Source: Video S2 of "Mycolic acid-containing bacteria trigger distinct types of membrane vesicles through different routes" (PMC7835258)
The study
The authors ask whether and how bacteria with a complex envelope (inner membrane, cell wall and an outer mycomembrane) form membrane vesicles. They use Corynebacterium glutamicum as the model and compare several stresses, using live-cell imaging, electron microscopy and biochemical analysis.

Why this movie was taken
It is the live-cell recording for one of these stresses, penicillin G, which inhibits cell wall synthesis. In the culture experiments it was used at a sub-lethal dose (0.4 U/mL). Cells were imaged by confocal microscopy with an Airyscan detector. FM4-64, shown in white, stains membranes. SYTOX green, shown in green, is a membrane-impermeable dye used to report cells with impaired membranes. There is one panel with the two colours merged. The printed clock runs from 0 to 90 min over 4 frames. Scale bar 2 µm. Yellow arrows were added by the authors to mark features of interest.

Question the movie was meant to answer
Under penicillin G, do cells form membrane vesicles, and if so where on the cell, and what happens to membrane permeability and to growth of the cells over time?

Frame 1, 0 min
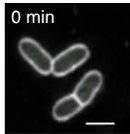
These are four *Corynebacterium glutamicum* cells, still joined as two sister pairs. Each cell has an inner membrane under a peptidoglycan-arabinogalactan wall, with mycolic acids anchored to that wall forming the outer mycomembrane. The wall resists turgor and holds the outer layer in place. Other work shows that this species inserts new wall at its poles and at the division septum, not along the side walls. Penicillin G blocks the transpeptidases that crosslink new peptidoglycan, so growing poles and septa should be the likely weak points. The movie asks whether membrane escapes there as vesicles, and whether the cell survives it.

At the start the envelopes look intact. FM4-64 traces smooth, continuous outlines with no blebs or clear vesicles, although it cannot separate the two membranes at this resolution. One pair bends into a V, typical of the snapping separation of this group, with the sisters still touching at their new poles. In the other pair a bright, complete septum crosses the junction, as expected where two daughter membranes lie back to back. SYTOX gives only a faint central haze in all four cells, probably slight background DNA staining or autofluorescence, so their membranes still largely exclude the dye.

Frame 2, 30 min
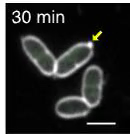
The first change at the envelope is local: one cell of the V-shaped pair now carries a compact, intense FM4-64 focus at its old pole, the end away from its sister. In other work on this species, the old pole makes more new peptidoglycan than the young one (PMC5296602), so poorly crosslinked wall under penicillin could be letting membrane bulge out, fold or pile up there. The focus fits an emerging vesicle, but the image cannot show whether it is enclosed, or which membrane it comes from. Its sister's old pole has only drawn into a faint point, and a weak wisp of membrane signal shows outside their junction. SYTOX stays low throughout, so membrane can accumulate without gross permeabilisation.

The lower pair has swung from nearly straight to a bend of roughly 105 degrees, with the sisters still in contact. This fits V-snapping, in which the wall around a finished septum breaks on one side. That division was already under way, so it need not be a drug effect. The cells have lengthened by roughly a tenth, so growth continues. New septa may be starting: midcell thickenings are paired in the sister without the focus and one-sided in the focus-bearing cell, and a faint band crosses the vertical cell. A dim haze lies outside that cell's flank near the band, possibly shed membrane or out-of-focus debris.

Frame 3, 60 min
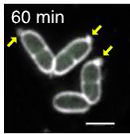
Membrane bulging at old poles is now shared by most of the cells: three of the four carry an FM4-64 feature there. The first cell's focus has persisted and projects further. The vertical cell of the lower pair has gained an intense focus on one shoulder of its old pole, with a fainter fringe outside it. The other upper sister's pointed pole has grown into a dim bleb beyond its outline. Repetition at old poles strengthens the case that weakened new wall lets membrane bulge out. The wisp at the V-shaped junction has also brightened, so a division-derived new pole may be following. Side walls carry no distinct bleb, although the faint haze beside the vertical cell's midcell persists. The dim bleb may hold less membrane than the bright foci, which could be folded or stacked. None of these polar features has visibly detached.

The same three cells show stronger septal membrane signals near midcell: paired in the upper sister and the vertical cell, and mainly one-sided in the first cell. Division therefore starts despite penicillin, but no new septum approaches the brightness of the completed one seen at the start. The cells have lengthened by roughly another 5%, so growth continues. The SYTOX haze has risen modestly in all four cells, to between about 1.6 and 2 times its starting level. It remains low and is not confined to the blebbing cells, so blebbing is proceeding without gross permeabilisation.

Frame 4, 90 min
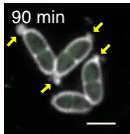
Membrane is now building up at a division-derived junction as well as at the old poles. At the V-shaped pair, the earlier wisp has become a bright FM4-64 bleb on the convex side, probably where the wall broke during snapping. The upper sister's dim old-pole bleb has become brighter and swollen into a rounded body roughly 0.6 µm across, still attached, which suggests continued membrane supply through weak polar wall. The vertical cell's focus stays intense. The first cell's focus has faded more than the general dimming of the outlines, leaving a projecting nub, so membrane may have redistributed, moved out of focus or been shed. A dim smear lies beyond this pole, but similar smears were present at the start, so it is not evidence of release. The fourth cell's old-pole membrane has thickened and brightened into a slight point, although it has no separate bleb.

The cells have lengthened by roughly another 5%, much as in the previous interval, so growth has not stopped. Midcell septal signals remain without clear closure, and the fourth cell now shows a faint one. This could reflect slowed septal wall synthesis, but the interval is short. SYTOX changes little in the other three cells but rises in the old-pole half of the fourth, whose peak now exceeds theirs. This could be a small leak or brighter DNA background. No cell floods with dye, so blebbing has proceeded without visible lysis or gross permeabilisation.

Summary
*C. glutamicum* contains its membranes within a rigid wall. Penicillin G blocks crosslinking of new peptidoglycan, and other work places new wall synthesis at poles and septa, most strongly at the old pole (PMC5296602), so weakening should appear there. At 0 min, four cells in two sister pairs have smooth FM4-64 outlines. By 30 min one old pole carries an intense membrane focus, while the lower pair bends sharply by V-snapping. By 60 min three cells have old-pole features. By 90 min one bleb has swollen to about 0.6 µm, a wisp at the V-shaped junction has grown into a bright bleb, and the fourth cell's old-pole membrane has thickened. Side walls show no distinct bleb, only a faint haze beside one cell's midcell. The cells elongate by roughly 17-31% over 90 min. Midcell septal signals appear in all four cells, but none clearly closes. SYTOX rises modestly yet stays low. The likeliest account is that turgor or continuing lipid supply pushes membrane through weak new wall while the remaining envelope holds.

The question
The movie answers partly. Cells form membrane blebs, mainly at old poles (30-90 min) and at a division-derived junction (a wisp from 30 min, a clear bleb by 90 min), with no clear blebs on side walls. Clear detachment is never seen, and the frames cannot tell closed vesicles from folded membrane, or inner membrane from mycomembrane. SYTOX shows no gross permeabilisation through 90 min: the haze rises about 1.6-fold in three cells and about threefold from a lower start in the fourth. In the authors' biotin-deficient recording, cells with a brighter haze go on to divide, so this rise need not mean damage, although display settings may differ and small leaks could be missed. Growth continues: cells elongate and start septa, but none visibly completes a new division. With four cells and no untreated control here, the movie cannot show whether growth is slowed or that penicillin is the cause.

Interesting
1. The old-pole blebs sit on one shoulder of the pole rather than at its tip. They may mark a scar left where wall tore or hinged in an earlier V-snap; other work finds that the broken peripheral ring leaves scars on the daughters (PMC4999543). Confidence: moderate for position, low for cause. Test: follow poles through a prior division and pulse-label wall with fluorescent D-amino acids.

2. Midcell signals persist from 30 to 90 min without clear closure in the upper sister and the vertical cell, so septation may start but stall. In the biotin-deficient recording, one cell keeps a partial septum from 60 to 90 min and closes it by 120 min, so a 60 min wait suggests delay only weakly. Confidence: low. Test: image Wag31 or FtsZ, with and without drug, in three dimensions and for longer.

3. Bleb histories differ: the vertical cell's compact focus stays intense, the first cell's fades, and the upper sister's dim bleb enlarges and brightens. These may be multilayered versus simple vesicles, or different stages of one process. Confidence: low. Test: correlative cryo-electron tomography with separate inner-membrane and mycomembrane labels.

